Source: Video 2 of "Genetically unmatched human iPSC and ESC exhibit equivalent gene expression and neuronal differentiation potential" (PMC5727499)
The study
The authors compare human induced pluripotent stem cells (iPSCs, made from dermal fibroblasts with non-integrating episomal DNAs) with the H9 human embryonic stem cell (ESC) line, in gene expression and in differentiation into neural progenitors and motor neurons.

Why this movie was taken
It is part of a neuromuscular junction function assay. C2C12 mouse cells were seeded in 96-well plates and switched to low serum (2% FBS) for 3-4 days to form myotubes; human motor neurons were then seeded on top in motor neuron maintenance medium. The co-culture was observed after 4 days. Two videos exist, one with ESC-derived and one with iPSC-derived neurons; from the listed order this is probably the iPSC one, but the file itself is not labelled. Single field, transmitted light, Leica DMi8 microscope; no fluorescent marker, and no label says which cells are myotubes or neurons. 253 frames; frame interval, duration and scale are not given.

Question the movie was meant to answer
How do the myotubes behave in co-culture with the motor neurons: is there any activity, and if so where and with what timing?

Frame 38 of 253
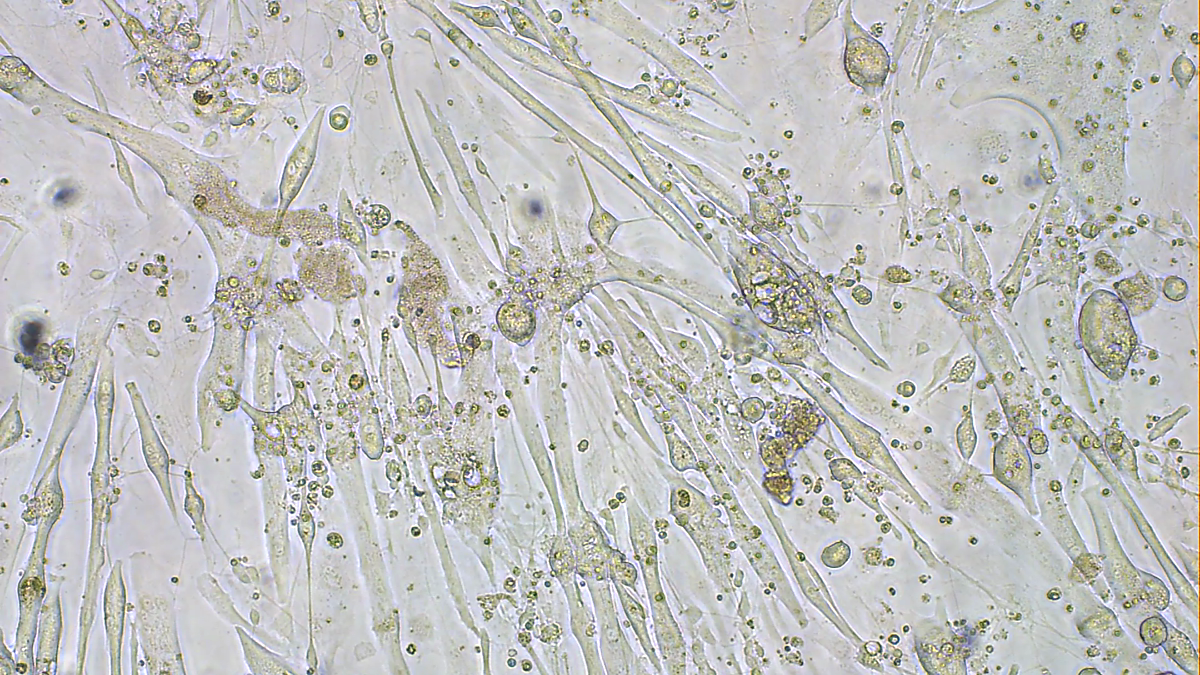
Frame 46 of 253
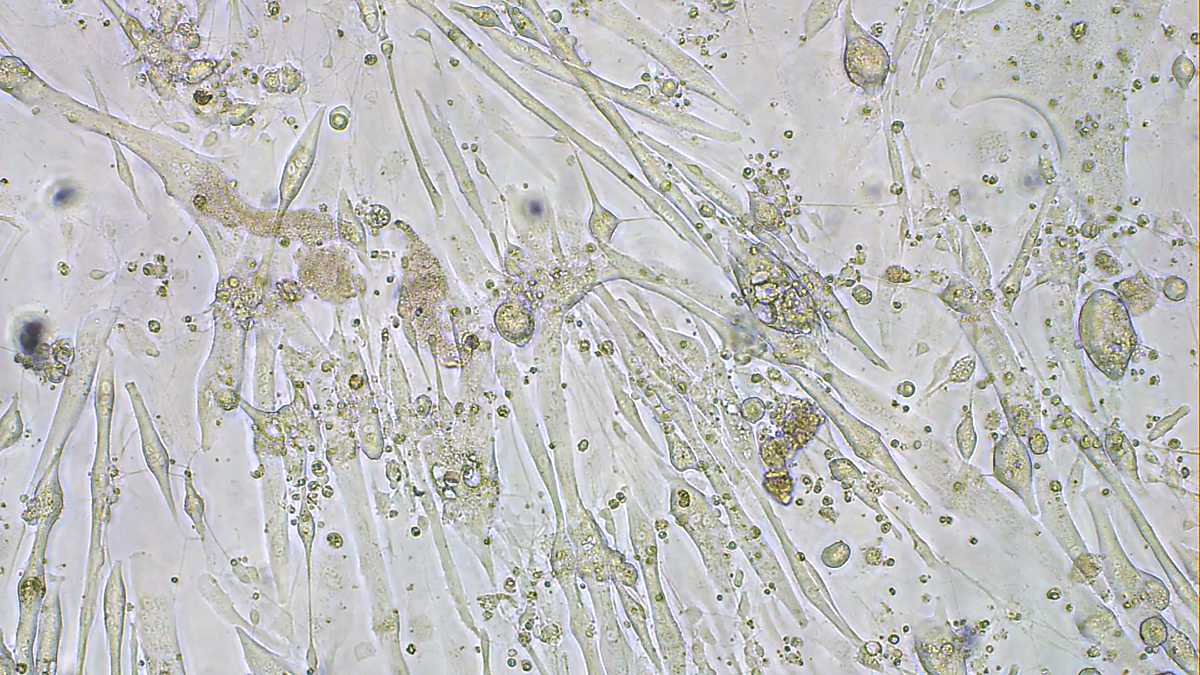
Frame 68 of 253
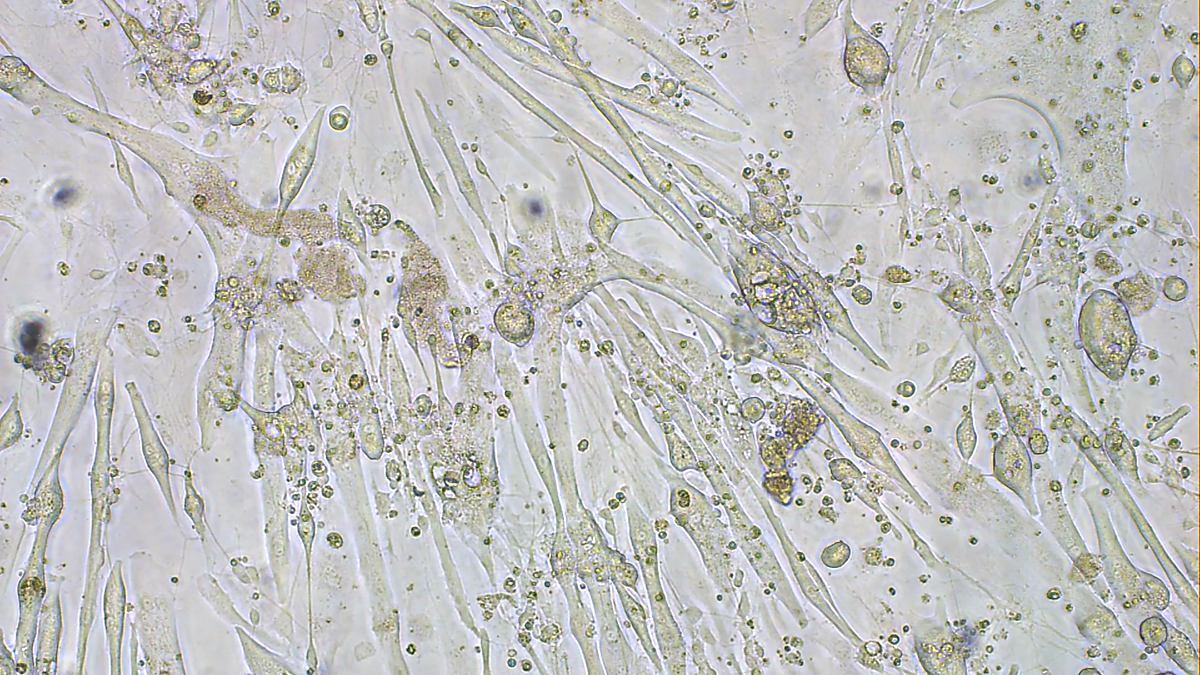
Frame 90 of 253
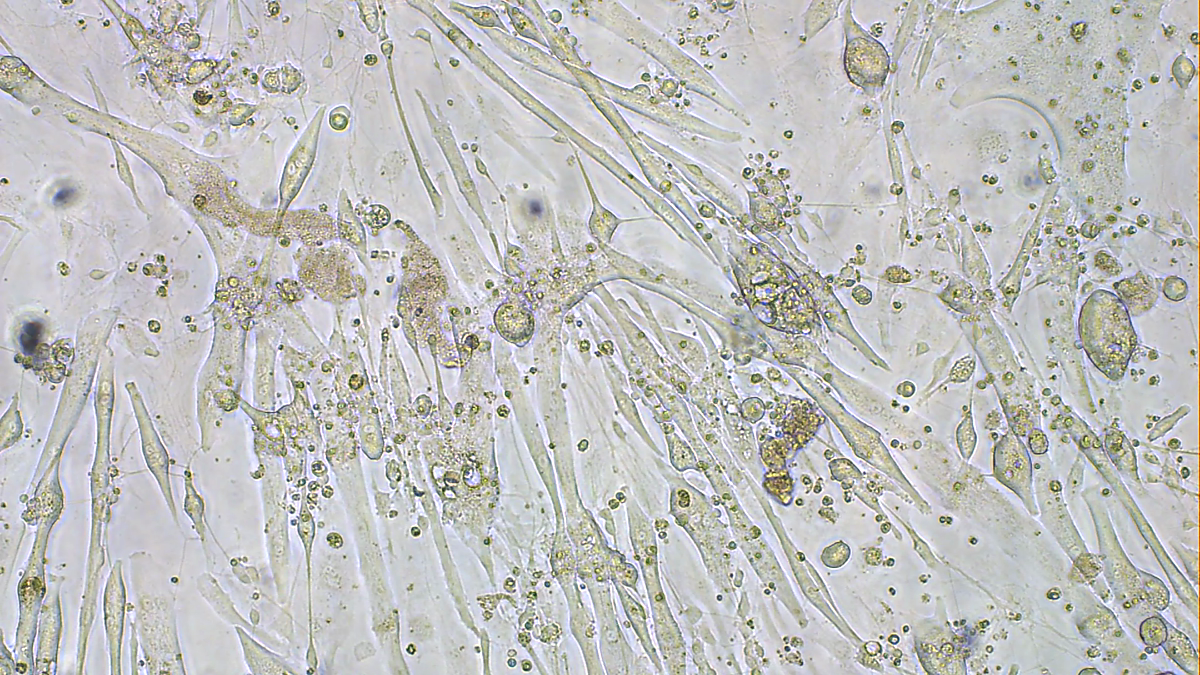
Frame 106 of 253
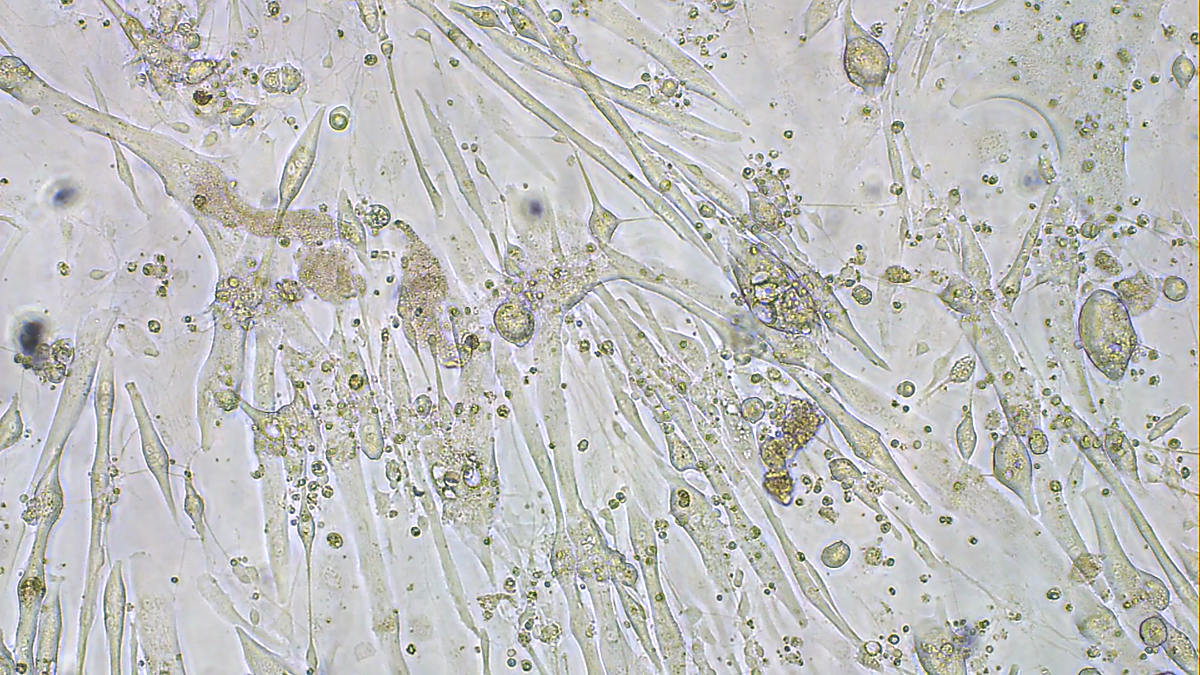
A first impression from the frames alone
The granular cluster twitches only just before hub twitches, with a variable lead, yet the hub can fire without it. In the frames, the cluster contracts by itself three times (near frames 34, 131 and 238). Each time it starts one to four frames before a hub contraction (peaks at 38, 131 and 240). The hub's other contraction (peak 206) has no cluster twitch before it. Both units are rare firers, so three of three cluster events falling just before a hub event is hard to put down to chance, although the sample is tiny. Inference: the cluster may be a trigger site for the branched tube, through leaky electrical coupling, through stretch of the shared branch, or both may share one axon with different latencies. The changing lead fits weak coupling that brings an almost-ready hub to threshold better than one continuous membrane. This is the only between-unit dependence with a repeated order in the movie.

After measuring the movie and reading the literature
Small muscle cell twitches just before bigger neighbour
In one nerve–muscle culture movie, a short muscle cell twitched three times, each time 1 to 5 frames before a large branched neighbour contracted, while the neighbour also contracted once without it; whether one triggers the other is untested, and three events leave chance as a serious rival.

The tests that would show triggering (drug block, calcium, cutting the contact, a longer recording) cannot be run on these files, and the one that could, looking for the same pattern in the paper's other movie, did not succeed after correction. What follows is therefore a timing pattern in one pair of cells.

A large branched myotube, the hub, contracts four times, with onsets at frames 37, 130, 205 and 239. A second unit beside it twitches three times, at 32, 129 and 236. All three twitches precede a hub contraction, by 5, 1 and 3 frames, and the hub is still until its own onset. The order the first reader saw is real.

The anatomy is different. The active unit is not the vacuole-filled cluster but a short tapered myotube alongside it whose ends draw together. The granular mass is moved one way by this myotube and the opposite way by the hub. The hub's branch passes beneath the mass and continues to the lower right, where tissue contracts with the hub in all four events. At the hub's solo contraction the short myotube stays still, so these behave as two units.

Is this more than chance? The fixed 1-5 frame window gives p = 0.004, or 0.012 after correcting for all ordered pairs. Letting the window vary as well raises it to about 0.05, and a two-sided test gives 0.028. With three events and a window chosen afterwards, chance is still about as likely as a true dependence. In the other movie two pairs look similar, but none survives correction (0.06-0.25).

The cause is untested. Stretch looks unlikely but is not excluded: the short unit tugs the contact by 0.30-0.47 px, a unit at frame 95 tugs it by 0.28 px without effect, and nine twitches of another unit pull a cell on the hub, none followed by the hub within 5 frames. The frame-95 control is weaker than two of the three tugs. Electrical coupling is conceivable, since differentiating C2C12 myoblasts couple through connexin 43, but nothing here shows it. One shared axon with fixed delays does not fit the variable lead; correlated neurons could.

The paper reports only that neuron-dependent contraction was observed, and none of the figures opened shows the co-culture. The nearest paper opened describes contracting single myotubes becoming synchronous over days. What remains new is a small ordered lead between two cells, seen three times: a modest lead for a longer, faster recording.

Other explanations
1. Chance coincidence of independent slow firers, about 50%. For: three events, many features inspected, p about 0.05 with free windows and 0.028 two-sided, no corrected repeat in movie 1. Against: corrected p 0.012 at the fixed window.
2. Correlated motor-neuron input, about 30%. For: neurons are present and contraction is reported as neuron-dependent. Against: a single axon with fixed delays does not fit leads of 1 to 5 frames; no axon to both units identified. Untested.
3. Leaky electrical coupling at the contact, about 10%. For: contact or overlap, order. Against: the hub's solo contraction at 205 was not followed by the short unit until 236; no coupling shown. Untested.
4. Stretch at the contact, about 5%. For: before hub onset, hub-side tissue moves up to 0.47 px at (780,335) and 0.15-0.24 at (830,365), more in two of three events than the 0.28 and 0.10 px of the frame-95 unit, so that control is not fully matched. Against: second event pulled only 0.30 px, had the shortest lead and equals the frame-95 pull (0.28; also 0.22 px at (800,345) against 0.05-0.12), which gave no hub contraction; 0 of 9 'six' twitches, which pull the cell on the hub 0.57-0.70 px and the hub 0.13-0.21 px (quiet level 0.10), were followed within 5 frames.
5. One continuous cell, under 5%: argued against by the hub-only event.
6. Drag by the hub, or compression artefact: excluded.
Rivals 2-4 are the forms of the dependence put at 50%.

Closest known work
Nearest: PMC7599749 (passages opened): spinal explant with human myotubes; single myotubes contract from day 3, 'synchronous unified contractions' by day 7, stopped by alpha-bungarotoxin. Same: coordination among innervated cultured myotubes. Left as new: only an ordered, variable lead between two separate myotubes, n = 3. PMC5457768 (passages opened): connexin 43 and dye coupling in early differentiating C2C12 myoblasts; makes coupling possible, no contraction measured. PMC4672046 (passages opened): the search words found only references, nothing on synchrony. PMC10427763 (not opened, abstract only): image-velocimetry contractility assay, method only.

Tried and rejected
Rejected: drag by the hub; key-frame artefact; granular mass as its own contractile unit; reverse order (0 of 4 hub events followed by the short unit within 5 frames). Not supported: a start at the contact; replication in movie 1. My earlier corrected value for movie 1 (0.017, 60 surrogates) is superseded by 0.08 (400 surrogates). Automatic clustering first merged short unit and hub. Movie-1 pair members can share tissue (bottom pair), so their onsets are less clean. Not runnable: blockers, calcium, real time.

